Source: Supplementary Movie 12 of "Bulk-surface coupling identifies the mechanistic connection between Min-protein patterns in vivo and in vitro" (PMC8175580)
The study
The authors put purified E. coli MinD and MinE with ATP into wide, flat microchambers whose inner walls carry a supported lipid bilayer, and study how chamber (bulk) height and the MinE:MinD ratio affect the membrane patterns. No cells are present.

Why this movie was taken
It appears to be one of four movies (11-14) that accompany a supplementary figure of representative patterns, sorted by pattern type and parameter combination. Heights ran from 2 to 57 µm; MinE from 0.5 to 3 µM at 1 µM MinD. The frame is a grid of 6 columns by 5 rows. Each filled tile is probably a separate recording at one height and ratio; black tiles have no recording shown. Tiles may end at different times. The axes are unlabelled, so the condition of each tile is unsure. Green is probably MinD (Cy3) and red MinE (Cy5), as in the paper's overlays; brighter means more protein on the membrane. Spinning-disk imaging began after 30 min of incubation, with images every 30-60 s. No clock or scale bar is visible.

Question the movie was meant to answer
What do the membrane patterns look like, and how do they change over time, in the different chamber conditions?

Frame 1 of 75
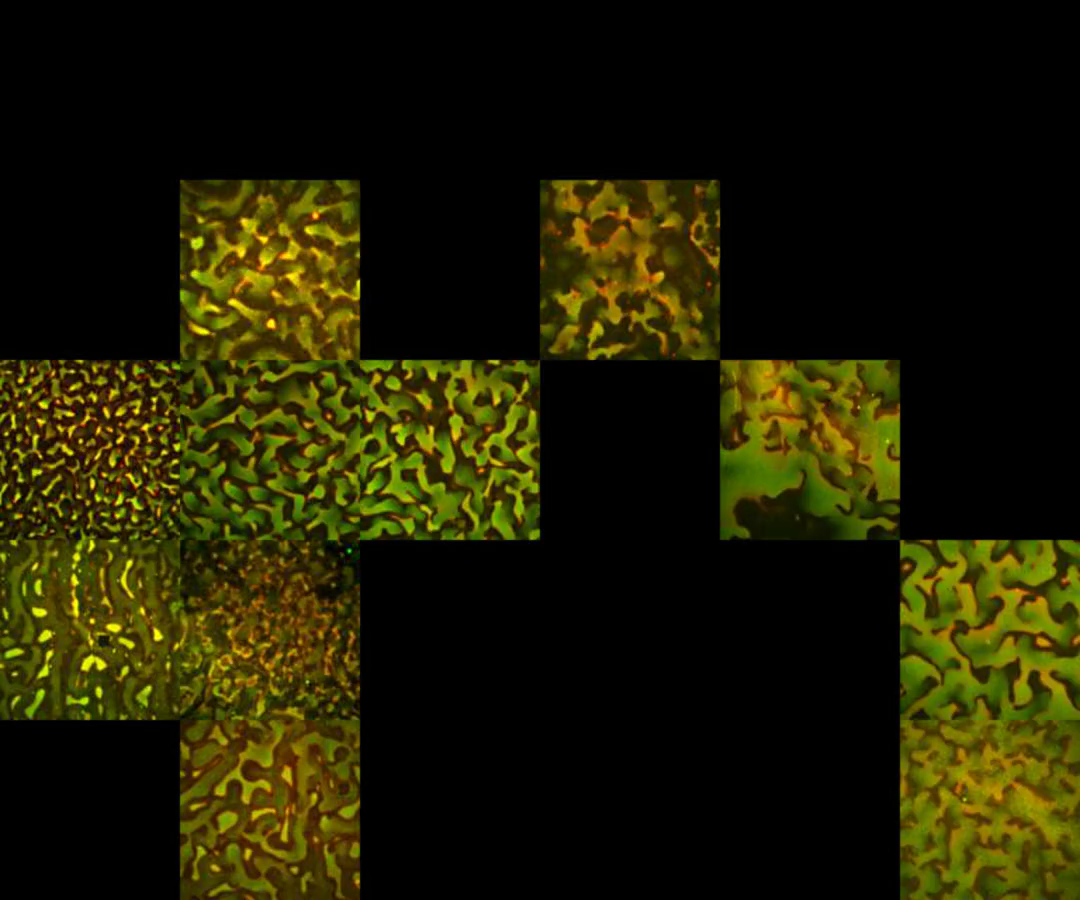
Purified MinD and MinE, fuelled by ATP, are sorting themselves between solution and a lipid bilayer, with no cell to guide them. From other work, ATP-bound MinD dimerises, inserts its amphipathic helix into the membrane and recruits more MinD and MinE. MinE then triggers MinD's ATPase, and MinD falls off and must exchange its nucleotide in the bulk before it can rebind. In E. coli this cycle sweeps pole to pole and keeps division at midcell. Here, chamber height sets how much protein the solution stores and whether opposite membranes can exchange it, while the MinE:MinD ratio sets how hard detachment is driven.

Thirty minutes or more after mixing, every filled chamber is already patterned. MinD, assuming the probable label assignment, occupies irregular, branching domains separated by depleted membrane. In the close-up, many domains fade gradually on one side and end abruptly on another, where MinE is relatively enriched. That polarity suits travelling fronts with MinE stripping MinD at the rear, but one frame cannot show motion. Domain size differs greatly, from small, dense patches to broad sheets, and one chamber holds compact, MinD-rich islands among elongated bands. One chamber mixes broad and fine domains, so conditions there are probably not uniform.

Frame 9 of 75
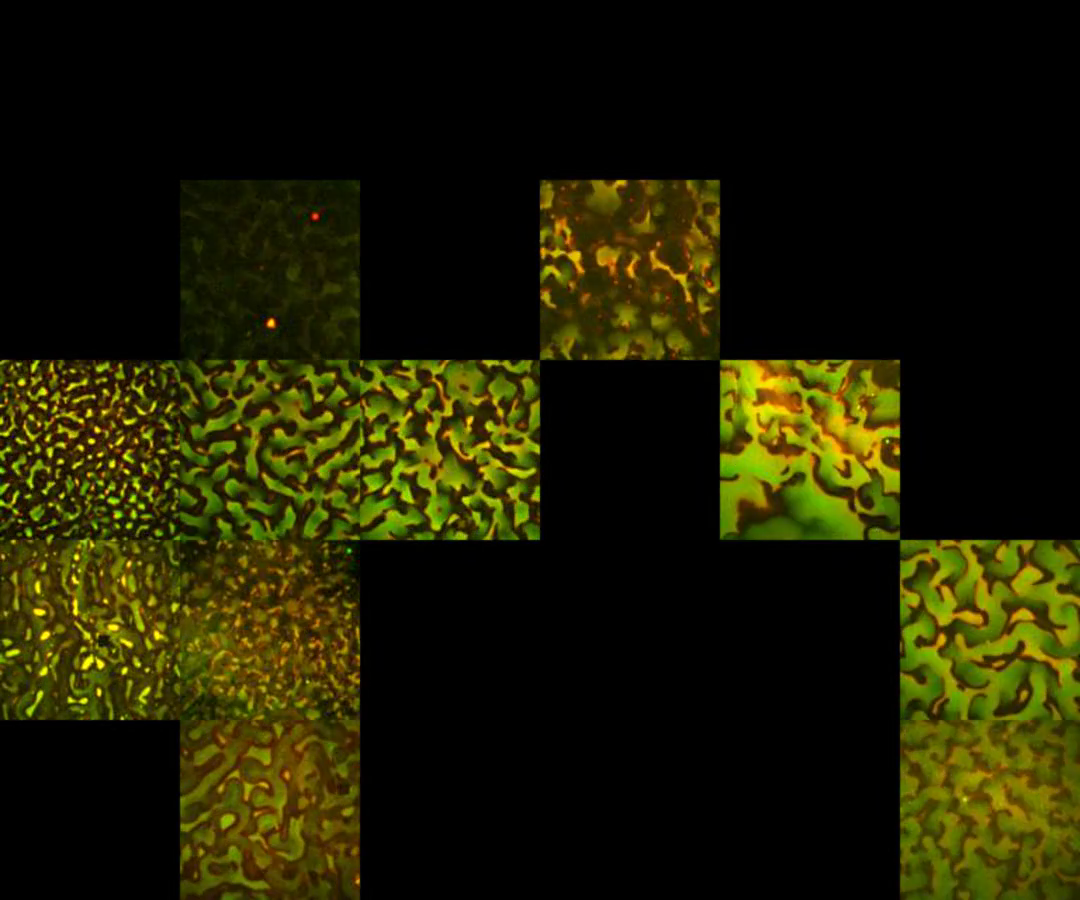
The Min proteins run a repeating cycle, and the chambers differ in its pace. In the two neighbouring medium-domain chambers, MinD domains change shape at every image yet partly return to the same layout after four to five images; in the bright far-side chamber they do so after about three, unless a faster cycle is being skipped. Domain size and MinE-enriched sharp edges are kept. On a given patch of membrane MinD builds up gradually and then drops abruptly, with MinE enrichment following MinD. This supports the travelling fronts suggested earlier: MinD binds ahead while MinE probably drives it off behind.

In the broad-sheet chamber, MinD refills a large depleted area, which empties in part and fills again. In the upper chamber with broad domains, MinD shrinks to a thin, MinE-rich network, spreads back into sheets, then shrinks again as new patches appear in the gaps. That resembles an irregular oscillation with a turn of about six images, perhaps with proteins shuttling through the bulk.

The compact islands in another chamber hardly move, so attachment and detachment there nearly balance locally, while the bands between them break into shorter pieces.

One chamber loses nearly all its signal, MinE somewhat faster than MinD, though stationary aggregates stay bright. The faint fronts that remain keep changing and recurring, so the cycle itself has not stopped; bleaching or loss of membrane protein could each cause the dimming.

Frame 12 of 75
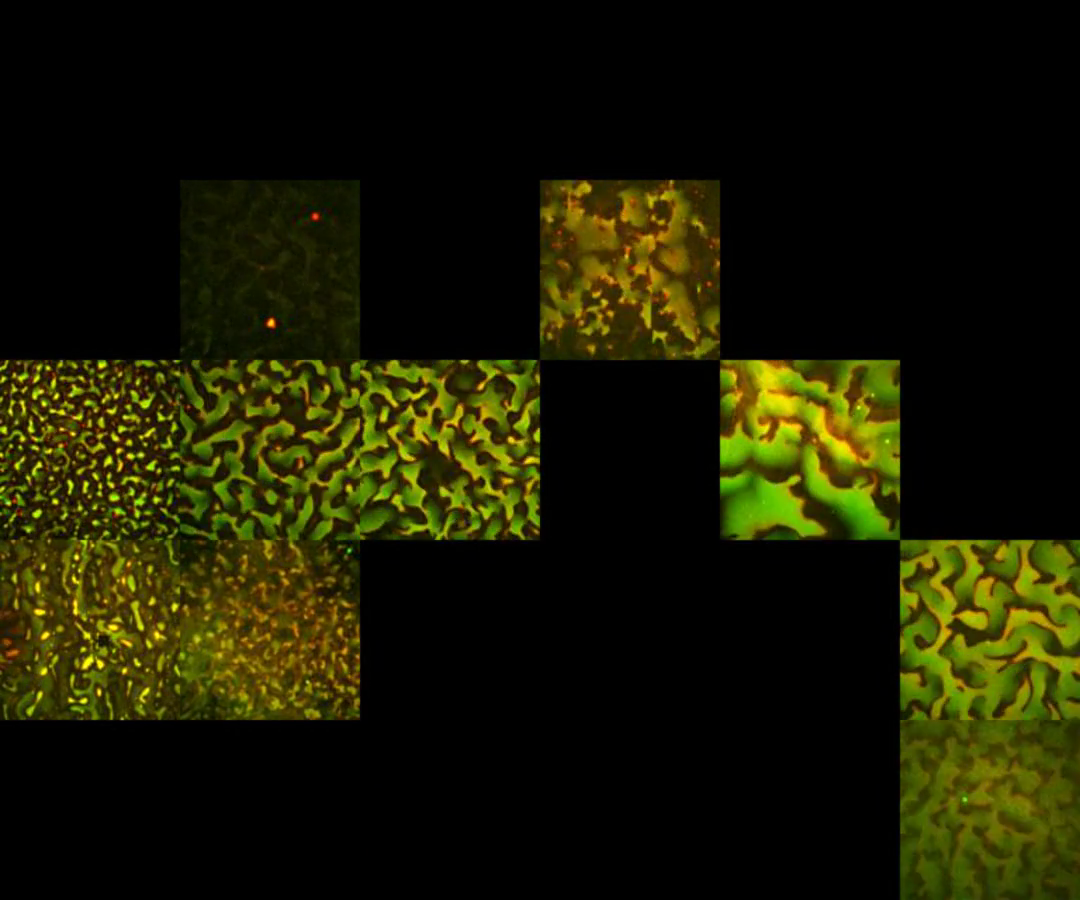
The Min proteins keep turning over, but on very different timescales. In the upper chamber with broad domains, the thin MinE-rich network disperses as MinD loads onto formerly empty membrane, and these patches merge into sheets broken by ragged gaps. This repeats the earlier cycle and strengthens the case for irregular oscillation: MinE probably clears one area while MinD released into the bulk rebinds where inhibition has faded. In the broad-sheet chamber, MinD refills the depleted membrane and new depleted bands then cut through the sheet, consistent with successive fronts. A neighbouring chamber with medium domains loses MinD locally, opening a depleted patch among domains that still keep their MinE-enriched edges.

By contrast, the compact islands mostly stay put. The labyrinth below the fine-and-broad mixed chamber changes little between successive images, but the small shifts add up: by its last image much of its first layout has been replaced. It is slow rather than fixed, and its blank tile, which follows at once, is the end of the recording and not pattern collapse. Slow patterns still probably exchange protein constantly, but these frames show only net occupancy, not turnover.

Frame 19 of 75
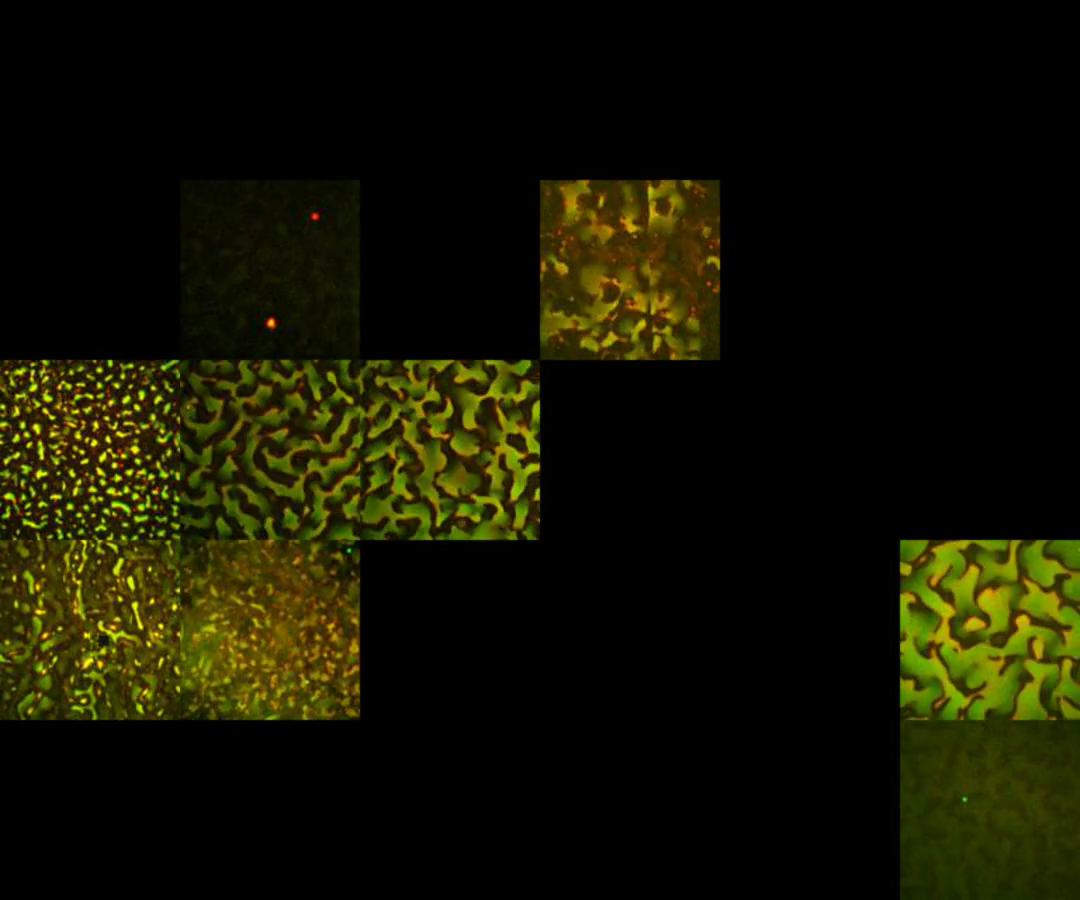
The upper chamber with broad domains runs through its cycle again, so its oscillation is repeating rather than relaxing. MinD sheets contract to a thin, MinE-rich network while faint MinD patches form in the cleared gaps, and those patches then grow into new sheets. MinE is probably finishing detachment in one place as recharged MinD nucleates in another. The chamber's one blank is an empty slot in the recording, since the pattern resumes only about one step further on.

In the broad-sheet chamber, shifting depleted bands keep dividing the MinD layer until the recording ends. The empty patch in the medium-domain chamber refills with MinD, empties and refills once more, so this stretch of membrane joins the cycle as a block.

In the finest pattern the motion itself is dying down: MinD strands that shifted strongly between images at the start now change little, and they increasingly break into separate spots.

The compact islands are less fixed than I said: several lengthen or are replaced by bright strands, so they remodel slowly.

In the lowest chamber both signals fade, but faint domains persist and still recur about every five images. That favours bleaching over pattern collapse, though net detachment remains possible.

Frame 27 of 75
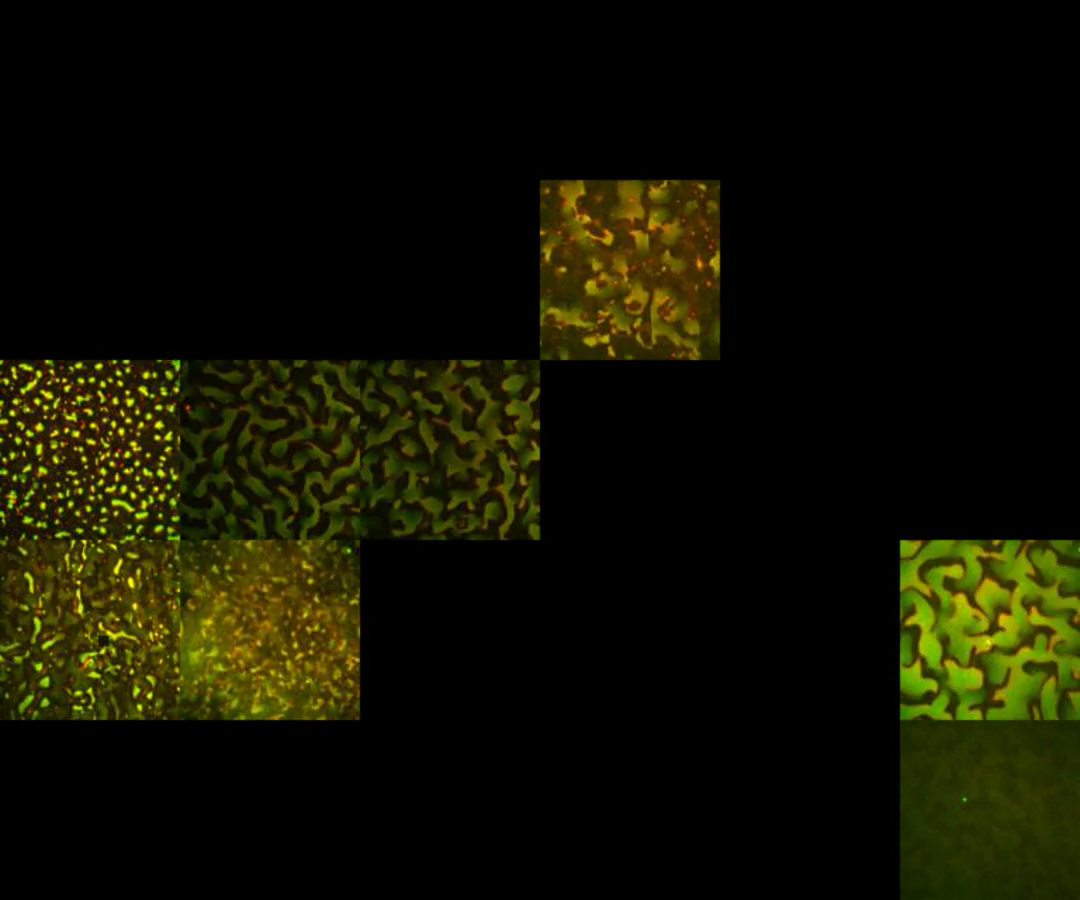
The Min cycle continues in every moving chamber, but in some it is slowing as well as dimming. The two neighbouring medium-domain chambers lose signal steadily, in MinD and MinE alike, yet their domains keep their spacing, their contrast and their MinE-enriched edges. That even loss fits bleaching. Bleaching alone would not change the kinetics, however, and a full cycle there now takes about five and a half to six images instead of four to five. Falling ATP, ADP build-up or light damage could slow it; this is a guess. The bright chamber at the far side keeps its signal and its three-image rhythm while its fronts rearrange.

The upper chamber completes another turn: MinD sheets break up into a ragged, MinE-rich network, then rounded MinD patches appear in the gaps and spread. The oscillation is therefore sustained, probably by MinD recharging in the bulk, though its turn has also lengthened to about seven images.

In the finest pattern, more MinD strands shrink into compact spots that then mostly stay put, so it seems to be settling toward a near-stationary state. Bands among the compact islands also shorten, but slowly. In the lowest chamber, domains are now barely distinguishable, but the faint texture still recurs about every five images, so the cycle goes on with little visible protein.

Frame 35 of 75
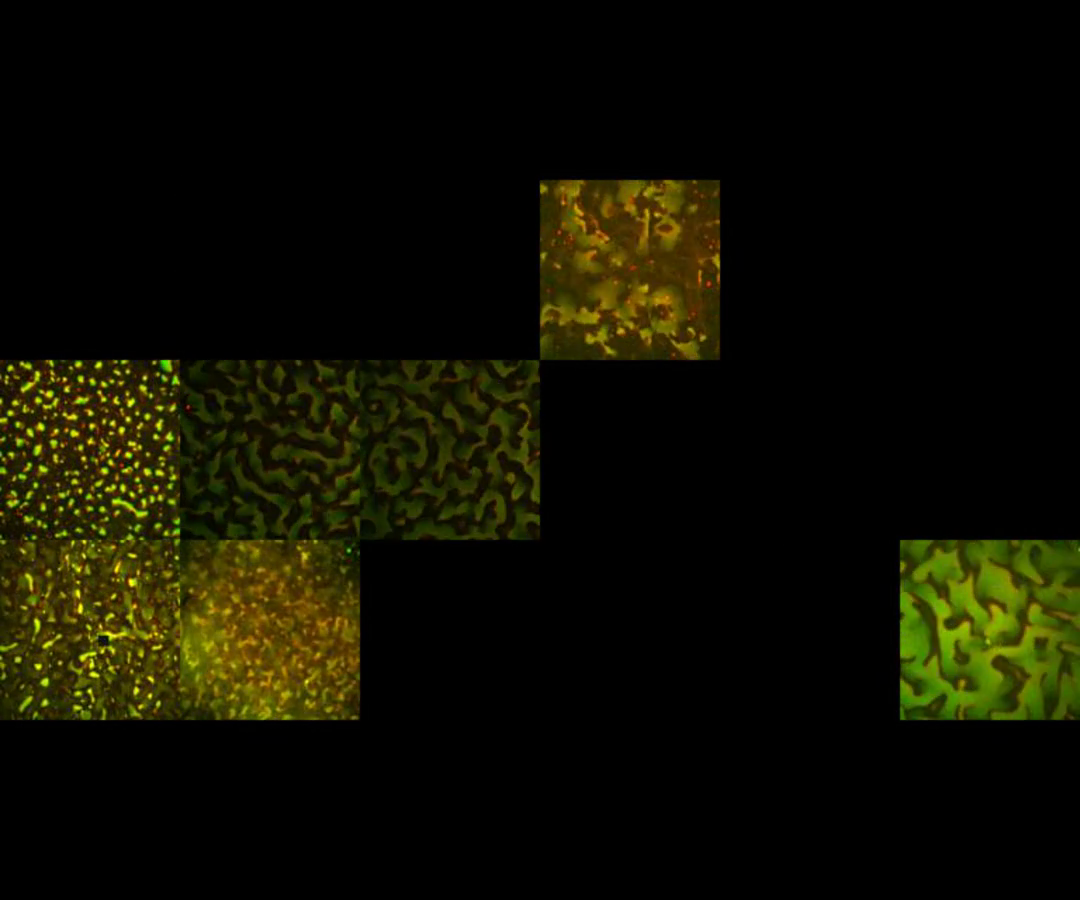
The Min proteins keep their fronts running even as less labelled protein is detected. In the bright far-side chamber, MinD domains merge, split and shift between successive images while keeping a similar width, and the layout still nearly repeats every third image. The MinE-enriched edges grow fainter and MinD dims slightly, so its signal is no longer fully holding as I said. Because the sharp edges persist and the rhythm is unchanged, fading of the MinE dye is more likely than loss of MinE activity. The two dim medium-domain chambers also keep remodelling. One forms longer bands; the other makes a curl that dissolves and re-forms at nearly the same place about once per cycle, as a small spiral centre would.

The upper chamber turns over again, but unevenly: a MinE-rich network gives way to new MinD sheets on some membrane, while a broad central zone stays nearly patternless. Regions are out of phase, with membrane toward the lower edge loading two to three images before the centre.

The fine spots now hold position almost exactly and the compact islands mostly do, supporting a near-stationary balance. The lowest recording has ended almost featureless, but its faint texture was still cycling, so its pattern had weakened or bleached rather than stopped.

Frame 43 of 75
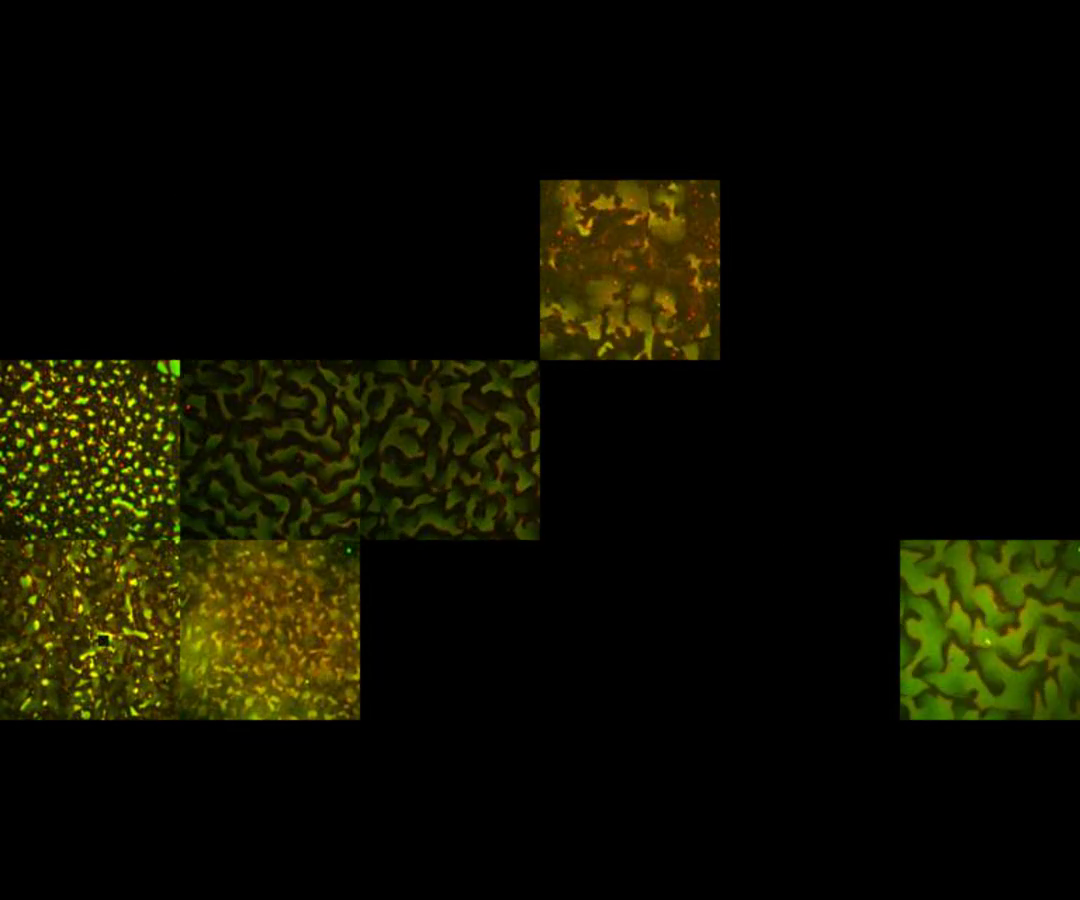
The Min cycle is still being driven in the moving chambers, so ATP has evidently not run out there, although the cycle goes on slowing: the medium-domain chambers now need about six and seven images per turn. The upper chamber completes another turn, in about eight images: MinD sheets shrink to a MinE-rich network, and new rounded MinD patches fill in below while the network is still thinning above. This supports the view that regions run out of phase. Recharged MinD probably lands first where MinE has already left. The straight seam cutting some patches stays in one place through every turn, so it is not a front; a break in the bilayer or image stitching could make it.

In the two dim medium-domain chambers, MinD domains reconnect at unchanged width and the signal has stopped falling. In one, the curled domain breaks up and a similar hook forms again at nearly the same place. MinD timing still winds around that point, as fronts do around a rotating spiral tip. In wide confined chambers, spirals are the commonest Min pattern (PMC5217063). The bright far-side chamber also reshuffles its sheets and keeps its thin MinE edges.

The fine spots stay in place. Among the compact islands, several bodies narrow while one strand persists, so net exchange there remains slow.

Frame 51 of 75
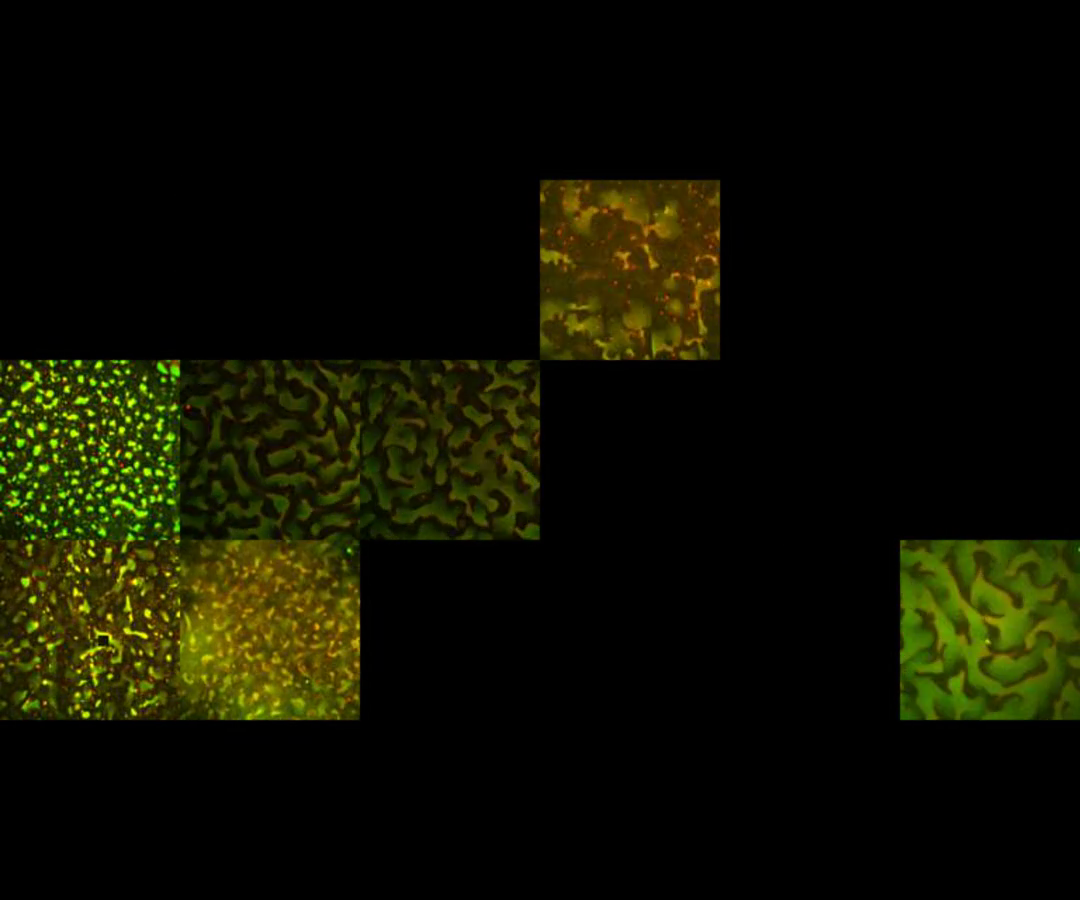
In the finest pattern the MinD spots stay locked in place, but their make-up is shifting. MinE signal slips by roughly 5% on the spots and more between them, while MinD signal climbs by about 15% on the spots and 40% on the membrane between them, and the spots broaden slightly. That is the direction expected if MinE's drive for detachment were really weakening and MinD were accumulating. Bleaching of the MinE dye could also contribute, and might brighten a MinD dye beside it by ending energy transfer, so the frames cannot decide. The unchanging layout could mean balanced exchange or clusters that barely exchange at all.

The upper chamber keeps cycling: MinD patches near one edge shrink to a MinE-rich network, sheets build up across the centre, then the centre empties while rounded patches reload toward that same edge. This alternation strengthens the out-of-phase reading, with released MinD probably recharging and landing in neighbouring recovered membrane.

In the far-side chamber, MinD sheets now join into longer, curved bands that recur every third image. The hook in the medium-domain chamber dissolves and returns within one cycle at nearly the same place, further support for a small rotating centre. The compact-island chamber retains its bright central strand, so its exchange remains slow or nearly balanced.

